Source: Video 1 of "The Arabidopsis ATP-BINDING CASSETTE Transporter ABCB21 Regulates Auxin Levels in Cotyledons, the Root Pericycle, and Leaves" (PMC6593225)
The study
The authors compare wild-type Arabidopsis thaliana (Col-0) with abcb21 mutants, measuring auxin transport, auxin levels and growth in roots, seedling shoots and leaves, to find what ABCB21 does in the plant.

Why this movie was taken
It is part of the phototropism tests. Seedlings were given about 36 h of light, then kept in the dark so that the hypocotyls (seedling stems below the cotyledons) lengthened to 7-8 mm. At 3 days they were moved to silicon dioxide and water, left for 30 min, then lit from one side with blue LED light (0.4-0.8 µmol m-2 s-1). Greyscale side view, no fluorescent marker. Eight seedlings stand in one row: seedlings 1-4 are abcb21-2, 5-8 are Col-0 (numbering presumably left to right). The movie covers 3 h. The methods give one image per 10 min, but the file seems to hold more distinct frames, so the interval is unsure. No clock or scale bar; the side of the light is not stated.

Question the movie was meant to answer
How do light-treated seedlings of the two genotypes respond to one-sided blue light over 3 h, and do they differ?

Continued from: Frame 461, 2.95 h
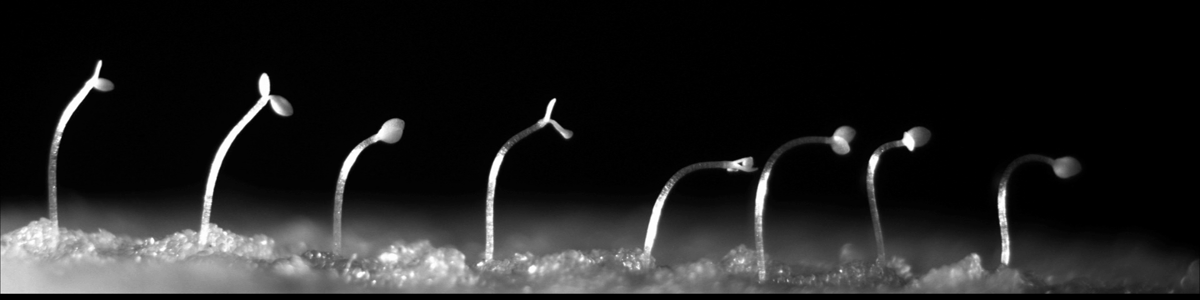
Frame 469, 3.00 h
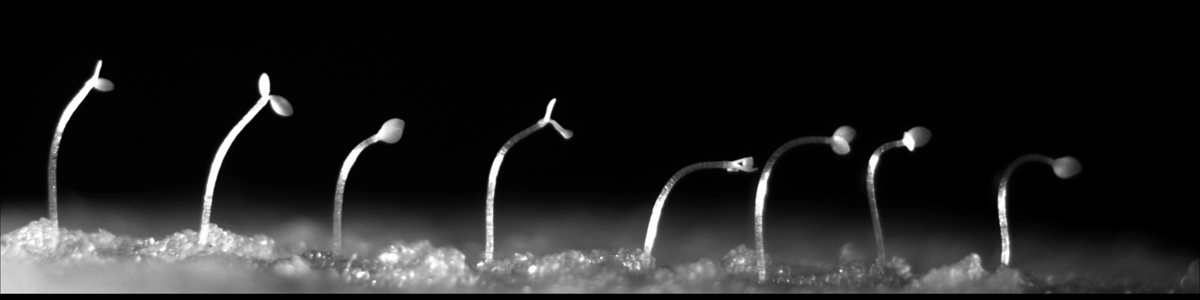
None of the eight hypocotyls changes posture here, because the frame repeats the last exposure; unequal growth in 7 and 3, or straightening in 1, has not been shown to end.

The movie therefore ends with phototropism established in both presumed genotypes. The upper stems of 5 and 6, presumed Col-0, lie about horizontal, 8 points some 15° below it and 7 lies short of it at about 78° from vertical. Presumed abcb21-2 stems remain more upright: 1 and 2 at roughly 40° after swinging back, 3 and 4 at about 55-65°, so the gap between 3 and 7 is small. Measured from each seedling's own starting angle, the largest turn is about 50-70° in 1-4 and 90-130° in 5-8.

Without ABCB21, the hypocotyl can still build the growth asymmetry needed to bend, but it seems to bend less. Weaker auxin supply or lateral redistribution could explain this; auxin is not visible here, and shading by position remains an alternative.

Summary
The seedlings' cotyledons and apex probably supply the auxin that phot1 signalling redistributes across the hypocotyl. In other Arabidopsis work, cells on the shaded flank then elongate faster and bend the stem toward the light (PMC3110179). Neither light direction nor auxin is directly visible here. The file holds only 24 different exposures, so times are approximate: 3 h makes them about 8 min apart, but the stated 10 min would make every time nearly a third longer.

During about the first 0.4 h, the hypocotyls showed only individual sways, the largest in 4 and 5 and in opposite directions. Seedling 2 was bending toward the seedling 8 end, presumably the lamp, by 0.51 h, 3, 4, 5 and 7 by 0.64 h, 6 and 8 by 0.77 h and 1 by 0.90 h. Curvature built mainly in the upper stem, while the lower stems held their angle, as expected if growth capacity is greater near the apex.

Seedlings 5 and 6 bent fast from 0.77 to 1.67 h and passed horizontal, and 8 turned steadily to end below it. Seedling 7 started on time but turned slowly until about 1.7 h. Seedlings 1-4 bent more moderately. From about 2.05-2.3 h the tips of 1, 2, 5 and 6 straightened, by about 15-27°, while 3, 7 and, more weakly, 8 kept bending and 4 levelled off at its tip. By 3.00 h seedlings 5 and 6 were about horizontal, 8 below and 7 slightly short of it.

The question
The movie answers partly. Both presumed genotypes bend, so ABCB21 is not required for phototropism. The presumed Col-0 seedlings bend more: from each seedling's own starting angle, the largest turn is about 50-70° in 1-4 and 90-130° in 5-8, without overlap. At 3.00 h the presumed abcb21-2 stems stand about 40-65° from vertical and the presumed Col-0 stems about 78-107°. This suggests reduced bending in the mutant rather than later onset, since a presumed mutant, 2, bends first.

The difference takes time to appear: at 1.41 h seedling 7 had turned no more than the mutants, and in final angle 3 comes close to 7. Four plants per genotype, grouped positions, possible shading, different starting postures (0.00 h) and inferred numbering prevent a firm conclusion. The mechanism is untested.

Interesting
1. Seedlings 1, 2, 5 and 6 all begin to straighten at their tips between 2.05 and 2.31 h, although 1 and 2 have reached only about 60° and 5 and 6 about 105-120°. The reversal is as large in 1 (about 20°) as in 5. Shared timing at different angles argues against alignment with the light as the only trigger and suggests gravitropism, autostraightening or a timed change in light sensitivity. Test: repeat on a clinostat, in straightening-deficient myosin mutants (PMC10352312), and at several fluence rates.

2. While the tips straighten, the stem farther down goes on curving, most clearly in 4 and 6, so the bend moves toward the base. A wave of auxin asymmetry travelling rootward could do this, or delayed growth in lower cells. The movement is clear, the cause unseen. Test: follow an auxin reporter and surface marks along the stem in both genotypes.

3. Seedlings 1, 3 and 7 lengthen by no more than about 1% before 0.77 h, then by about 5-12% as they bend. Reduced upright growth before bending has been reported, with phot1 inhibiting ABCB19 (PMC3110179). Confidence is low, because stems leaning toward or away from the viewer appear shorter. Test: image from two sides, with a dark control, and compare abcb21 with abcb19.

